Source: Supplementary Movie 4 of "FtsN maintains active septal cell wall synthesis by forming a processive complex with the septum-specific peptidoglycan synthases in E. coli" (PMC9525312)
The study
The authors use live single-molecule and super-resolution imaging to ask how FtsN, an essential inner-membrane division protein, behaves at the division site, and how this relates to the cytoskeletal protein FtsZ and to septal cell wall synthesis.

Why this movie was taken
It is one of three example movies of single-molecule tracking of full-length FtsN. Living E. coli carry FtsN with a Halo tag inserted in its periplasmic part (FtsN-Halo SW, the cells' only FtsN source), sparsely labelled with the red dye JF646 so that single molecules appear as spots. No drug treatment is mentioned. One greyscale panel, epifluorescence, focused near the bottom of the cell; a cylindrical lens encodes depth in spot shape. One 100-ms exposure every 1 s for 150 s; clock printed. Scale bar 500 nm. The yellow outline presumably marks the cell and the arrow the division site, but neither is explained for the movie; nor is the signal outside the outline.

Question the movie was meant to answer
What does a single FtsN molecule at the division site do over time?

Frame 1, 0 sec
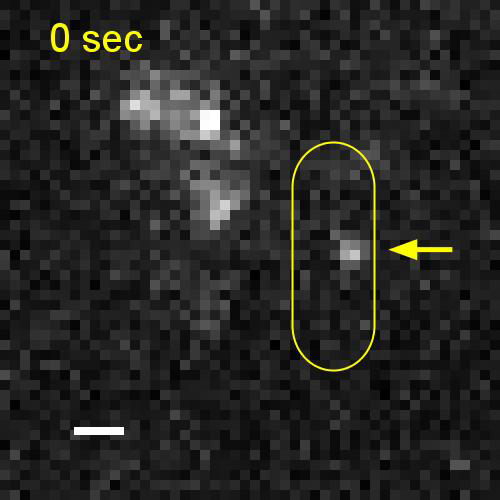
FtsN is anchored in the inner membrane of *E. coli*, with a short cytoplasmic tail that can bind FtsA, and so connect to FtsZ, and a large periplasmic part. From other work, its periplasmic E domain helps activate the septal synthase FtsWI, while its SPOR domain binds septal glycan strands stripped of their peptide stems. FtsN could therefore follow treadmilling FtsZ (tens of nm/s), travel with active synthase (roughly 8 nm/s), stay parked on glycan, or diffuse away. Following one molecule's speed around the septum should help separate these.

At the start, one compact JF646 spot lies almost halfway along the outlined cell, level with the arrow and slightly to one side of the long axis. It is probably a single FtsN-Halo molecule held at the division site, since a freely diffusing membrane protein would smear over a 100-ms exposure. Most FtsN here is unlabelled, so the otherwise dark midcell doesn't mean that the division ring is empty. One frame can't tell a stationary molecule from a slowly moving one: at synthase speed it would shift less than one pixel (about 100 nm) per second.

The brighter patches outside the outline may be FtsN in neighbouring cells, but nothing here identifies them.

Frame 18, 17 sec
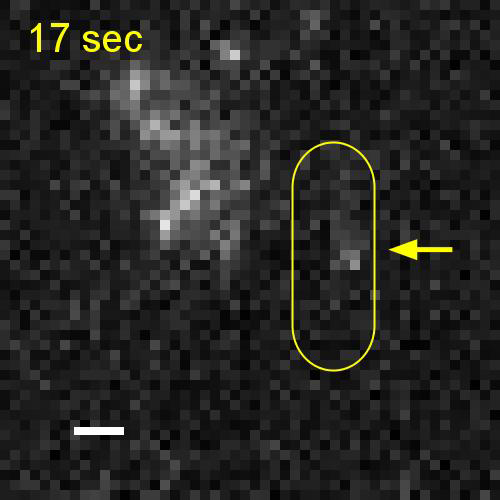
The FtsN molecule stays bound at the division site for these 17 seconds, without clear progress around the septum. Its spot dims and recovers but keeps returning to nearly the same place; the slight shift along the cell at 17 s is within the scatter of a faint spot. An FtsN carried by treadmilling FtsZ at about 30 nm/s would have covered roughly 500 nm, much of the cell's width, so that looks unlikely here. At synthase speed it would have gone only about 140 nm, little over a pixel and less in projection if it moved partly in depth. Slow travel with FtsWI and parking on denuded glycan or an inactive complex therefore both remain possible. The dimming may come from dye photophysics or a change in depth.

Outside the outline, the bright patches rearrange within seconds, as several labelled molecules diffusing in a neighbouring cell's membrane probably would. The midcell molecule, by contrast, is tethered.

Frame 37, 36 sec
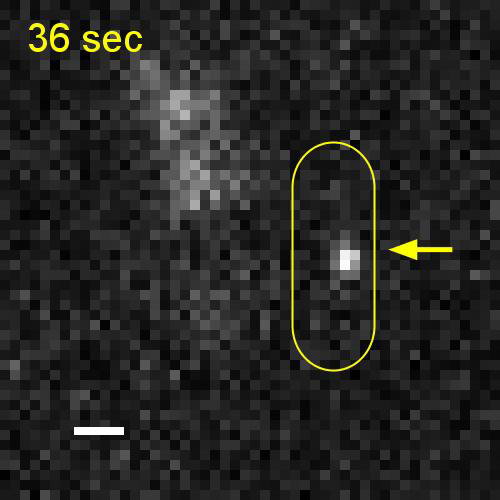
The FtsN molecule is still held at the division site after 36 seconds, but it may have begun to creep around the septum. Its spot keeps about 170 nm from the long axis until roughly 26 s, then lies progressively closer, about 120 nm from it by 34–36 s. That shift of nearly 50 nm across the cell is about three times the scatter of a single position, so it is probably real, though ten seconds is too short to call it sustained travel. FtsN carried by treadmilling FtsZ would have gone some 300 nm in that time. A few nanometres per second is closer to the pace of active FtsWI, which averages about 8 nm/s (PMC10390529).

The still first 26 seconds may have been a hold, on denuded glycan or an idle complex, before FtsN joined a moving synthase. They could also be travel mainly in depth along the side of a narrow septum, which a sideways measurement misses.

The spot is faint for much of the interval and nearly doubles in brightness for one frame at 36 s. A dye fluctuation is likely, and a second labelled FtsN passing the same place isn't excluded.

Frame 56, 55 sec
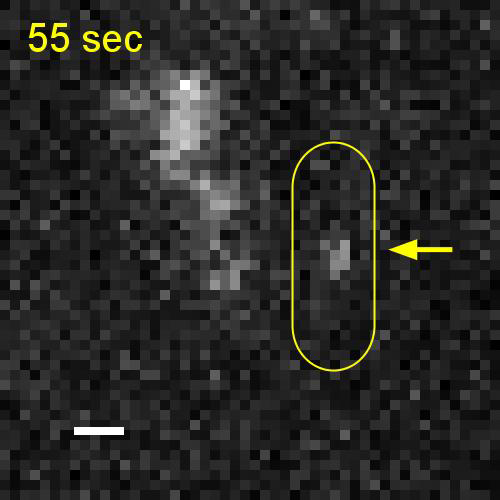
The FtsN molecule keeps creeping around the septum in one direction, toward the long axis. Its distance from the axis falls gradually from about 120 nm at 36 s to about 60 nm at 55 s, roughly 3 nm/s, with no sudden step. The apparent return at 52 s is no larger than the scatter of a single position. The same pace fits the movement back to about 26 s, so FtsN has now gone nearly 100 nm in one direction. Free diffusion would not give such directed motion, and permanent parking on denuded glycan would give none.

FtsZ-driven travel at about 30 nm/s would have covered more than 500 nm in these 19 seconds, so FtsZ is unlikely to be carrying it. A processive synthase is the better candidate. At its average of about 8 nm/s FtsN would have gone 150 nm, but individual speeds are spread around that value and sideways tracking underestimates movement around a curved envelope (PMC10390529). Synthesis itself isn't reported here.

The spot is now more often elongated along the cell than in the first seconds. With the cylindrical lens, this probably reflects a small change in depth as FtsN follows the curve of the septum.

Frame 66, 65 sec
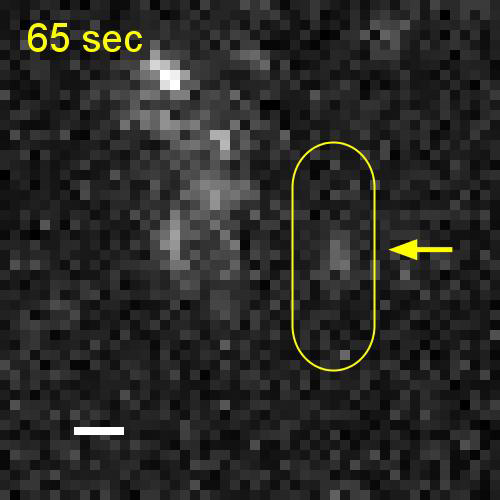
The FtsN molecule continues around the septum, and its slow one-way movement now looks processive. Its distance from the long axis shrinks from about 60 nm at 55 s to 20–35 nm at 65 s. Ten seconds alone give a rough speed of 2–3 nm/s, but this continues the earlier line: since about 26 s FtsN has moved about 130 nm across the cell at close to 3 nm/s. The spot is bright and compact across the cell at 58 and 60 s, which makes its position there reliable.

This steady pace is about a tenth of treadmilling FtsZ and slower than the average active synthase, so FtsN is probably riding with a slow FtsWI complex, or moving partly in depth. Drift of the whole field is unlikely, since the labelled neighbouring cell keeps the same average footprint. A small roll of this cell alone isn't excluded.

By 65 s the spot is dim and stretched along the cell, perhaps from dye fluctuation or depth, but FtsN is still detectable, so this isn't release.

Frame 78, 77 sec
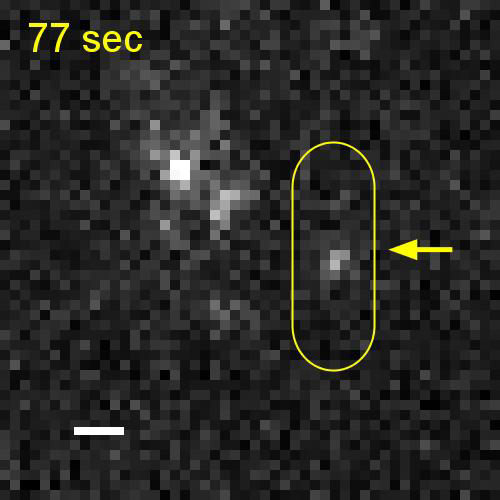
The FtsN molecule has reached the long axis, still moving around the septum at its slow pace. Its distance from the axis falls from about 30 nm at 65 s to almost zero by 77 s, a little over 2 nm/s within this interval and about 3 nm/s since 26 s. It doesn't pause: the change over these 12 seconds is only about 30 nm because the molecule is slow, and averaging several frames is needed to see it.

About 160 nm of travel in one direction without detachment fits FtsN bound to a processive septal synthase. A synthase at 8 nm/s would have gone some 400 nm over the same 51 seconds, and FtsZ far more, so this complex is slow. Precursor supply or a difficult stretch of wall might slow it, but nothing here shows which. Brief contacts of the SPOR domain with denuded glycan might add drag; that too is a guess.

The spot is only somewhat dimmer at 73 s and remains at the same place, so there is no sign of release.

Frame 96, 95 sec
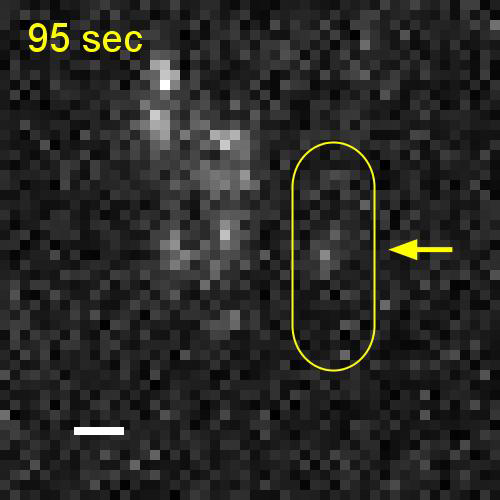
The FtsN molecule crosses the long axis and carries on around the septum toward the side away from the arrow. It goes from close to the axis at 77 s to about 55 nm beyond it by 95 s, about 3.6 nm/s and the same direction as before. The position at 95 s therefore belongs to a trend already visible at 85–94 s. Since about 26 s FtsN has travelled some 210 nm across the cell at a nearly constant 3 nm/s. That is processive movement, well below FtsZ's speed, as expected if FtsN stays with a slowly synthesising FtsWI complex.

The spot is most elongated along the cell around the axis, compared with its compact shape at the start. Through the cylindrical lens this is consistent with FtsN having moved in depth along the curved septum, although a slow focus change could look similar.

Outside the outline, one spot holds nearly the same place from 80 to 95 s while the signal around it rearranges. My description of that signal as diffusing was therefore incomplete: at least one molecule there is probably bound. Its steadiness, while FtsN shifts by some 60 nm, argues against stage drift.

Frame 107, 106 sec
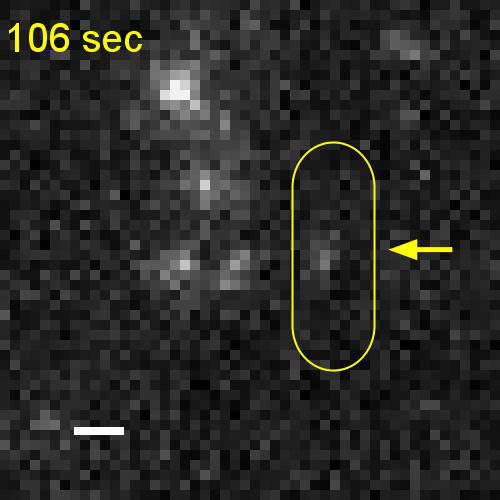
The FtsN molecule moves a little further from the long axis, then its sideways progress becomes slower. It goes from about 55 nm beyond the axis at 95 s to about 80 nm by 102 s, on the side away from the arrow, and stays near there to 106 s. The spot is compact at 102 and 104 s, so its position there is well defined.

From about 26 to 102 s FtsN has covered nearly 240 nm across the cell in one direction, at a steady 3 nm/s or so. That is far too slow for treadmilling FtsZ and too directed for a molecule parked on denuded glycan. Travel with a slow, active FtsWI complex is the best explanation, although neither synthesis nor the partner is labelled. The apparent slowing could be a real pause, or FtsN may be rounding the side of a narrow septum, where more of its path lies in depth. Four or five seconds can't decide.

The spot also becomes dimmer after about 100 s, as would happen if FtsN were leaving best focus, though dye fluctuation could do the same.

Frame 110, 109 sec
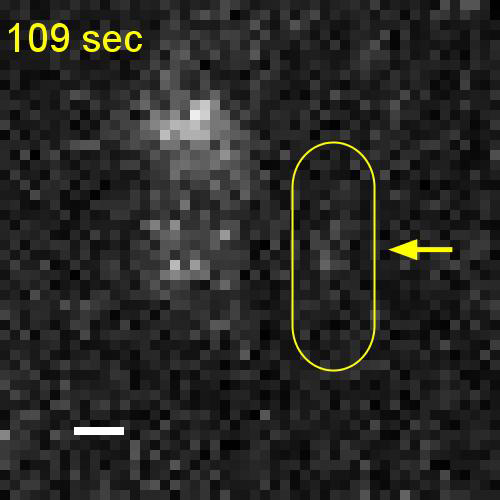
The FtsN molecule stays bound at the division site, just past the long axis on the side away from the arrow, with no resolvable movement in these three seconds. Its spot is compact at 107 s and lies within about half a pixel of the same place through 109 s, where it is faint and drawn out along the cell. Travel with active FtsWI would advance FtsN by only about 25 nm here, a quarter of a pixel, so this interval can't separate slow travel from a pause. What it adds is support for the position beyond the axis, and hence for the earlier net displacement. The dimming at 109 s resembles earlier dips that recovered, so it is not yet evidence of release or bleaching.

Outside the outline, most of the signal rearranges from one second to the next, as expected if several labelled molecules are diffusing there, in contrast to the tethered FtsN at midcell.

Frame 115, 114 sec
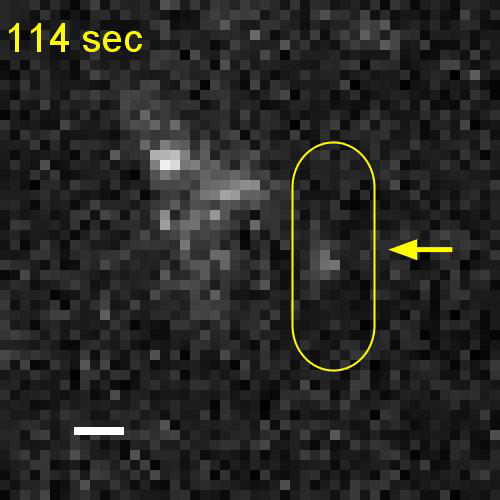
The FtsN molecule is still bound at the division site, and its sideways movement has slowed. The dip at 109 s was not release, because the spot is compact again at 110 s in the same place. It dims once more at 111 and 113 s and recovers by 114 s, staying about 80 to 100 nm beyond the long axis.

From 102 to 114 s FtsN advances by only 10–15 nm, close to the uncertainty, where the pace it kept from about 26 to 102 s would have taken it nearly 40 nm. The earlier run was a sustained one; what is new is the slowing at its end. The synthase may have paused, or FtsN may have been caught on denuded glycan through its SPOR domain. Equally, a complex moving at constant speed would show less sideways motion as it turns up the far side of a narrow septum, with more of its path in depth. The spot is also less elongated along the cell than it was near the axis, as it was at the start of the movie on the opposite side, which favours some change in depth.

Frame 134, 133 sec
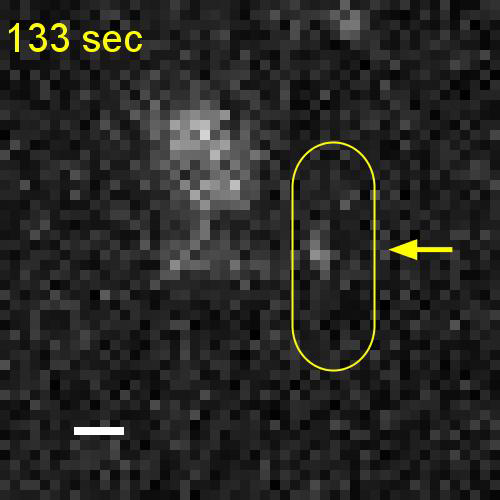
The FtsN molecule stays bound at the division site through 133 seconds and keeps edging around the septum in the same direction. Its average position moves from about 95 nm beyond the long axis at 114 s to about 125 nm at 133 s, on the side away from the arrow. Single positions scatter more widely here, and those at 131 and 133 s, about 150 nm out, are the farthest yet. The trend is 1 to 2 nm/s, slower across the cell than the 3 nm/s run before 102 s, but not a complete stop.

This could be a synthase working more slowly, or moving and pausing. It could also be FtsN at an unchanged speed rounding the far side of a narrow septum, so that much of its path lies in depth. The spot's shape varies too much in these dim frames to read depth reliably.

The spot vanishes for one frame at 123 s, is faint at 124 s, and is back in the same area at 125 s. A blink of the dye is more likely than release, although a new labelled FtsN binding there can't be ruled out completely.

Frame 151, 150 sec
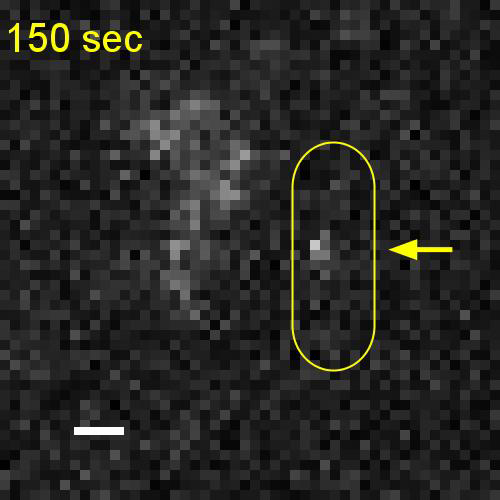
The FtsN molecule stays bound at the division site to the end, so this attachment lasts at least 150 seconds if the spot is the same molecule throughout. From 133 to 150 s it moves very little across the cell, lying about 120 to 150 nm beyond the long axis; the change of some 15 nm is within the uncertainty. It dims strongly at 141 and 148–149 s but is compact again at 150 s.

Over the whole movie FtsN crosses from about 170 nm on one side of the axis to about 130–150 nm on the other, roughly 300 nm, always in the same direction. It first keeps still across the cell, then runs at about 3 nm/s from about 26 to 102 s, then slows to about 1 nm/s. One reading is hold, run and slowdown, with holds on denuded glycan or a stalled synthase. Another is one continuous trip at just over 3 nm/s around a narrow septum about 300 nm wide, where motion at both sides is hidden in depth. Either way the movement is processive, roughly ten times slower than treadmilling FtsZ, and best explained by FtsN riding with a slow synthase. Synthesis itself isn't visible.

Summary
FtsN is anchored in the inner membrane and has a large periplasmic part. From other work, it helps activate the septal synthase FtsWI, binds stem-free (denuded) septal glycan through its SPOR domain (PMC10390529), and connects to FtsZ through FtsA. In this movie one labelled FtsN, if it is the same molecule throughout, stays at the division site from 0 to 150 s and moves one way around the septum. It lies about 170 nm to one side of the long axis until about 26 s, then moves at a steady 3 nm/s or so, crosses the axis at about 77 s, and is about 80 nm beyond it at 102 s. After that it advances at about 1 nm/s, ending 130–150 nm beyond: roughly 300 nm in all. The spot vanishes for one frame at 123 s and dims at times, but returns to the same place. Outside the outline, most of the signal rearranges between frames, probably FtsN diffusing in another cell.

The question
The movie answers the question for this molecule: FtsN stays bound and moves slowly and processively across the division site, seen by comparing 0, 26, 55, 77, 102 and 150 s. Over 150 s, treadmilling FtsZ at 30 nm/s would cover 4,500 nm, so sustained travel with FtsZ is very unlikely. Permanent parking on denuded glycan is also unlikely: in a companion movie of an immobile FtsN, the molecule keeps its place within about 20 nm for 100 s. The run is slower than the roughly 8 nm/s average of active synthase, but individual speeds are spread and sideways tracking underestimates movement around the envelope (PMC10390529), so travel with a slow FtsWI complex fits best. The neighbouring cell doesn't shift with FtsN, which argues against field drift; rotation of this cell alone isn't excluded. Neither synthesis nor binding partners are visible.

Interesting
1. The still start and slow end have two readings. FtsN may hold, run and slow, switching between denuded glycan or a stalled synthase and a moving complex. Or it may travel at a constant 3.3 nm/s or so around a narrow septum about 300 nm wide, with the ends hidden in depth. Both fit the positions about equally. The spot is compact at first, most elongated along the cell near the axis and less so again after 110 s, which favours some movement in depth; a focus change could mimic this. Calibrate the lens to recover depth, measure septum width in the same cell, and compare cells with FtsI inhibited.

2. Attachment lasts at least 150 s and covers about 300 nm or more. FtsN may bind through several contacts at once, so losing one need not release it. Persistence is fairly certain; the cause is a guess, and replacement by another labelled molecule around the dark frame at 123 s isn't excluded. Measure dwell times and run lengths with sparser labelling, correct for bleaching, and compare SPOR and E-domain mutants.

3. Outside the outline, one spot stays put from 80 to 95 s amid shifting signal. Some FtsN there may be bound, possibly at another septum. Confidence is low, since cell boundaries aren't shown. Image brightfield and labelled FtsZ alongside.

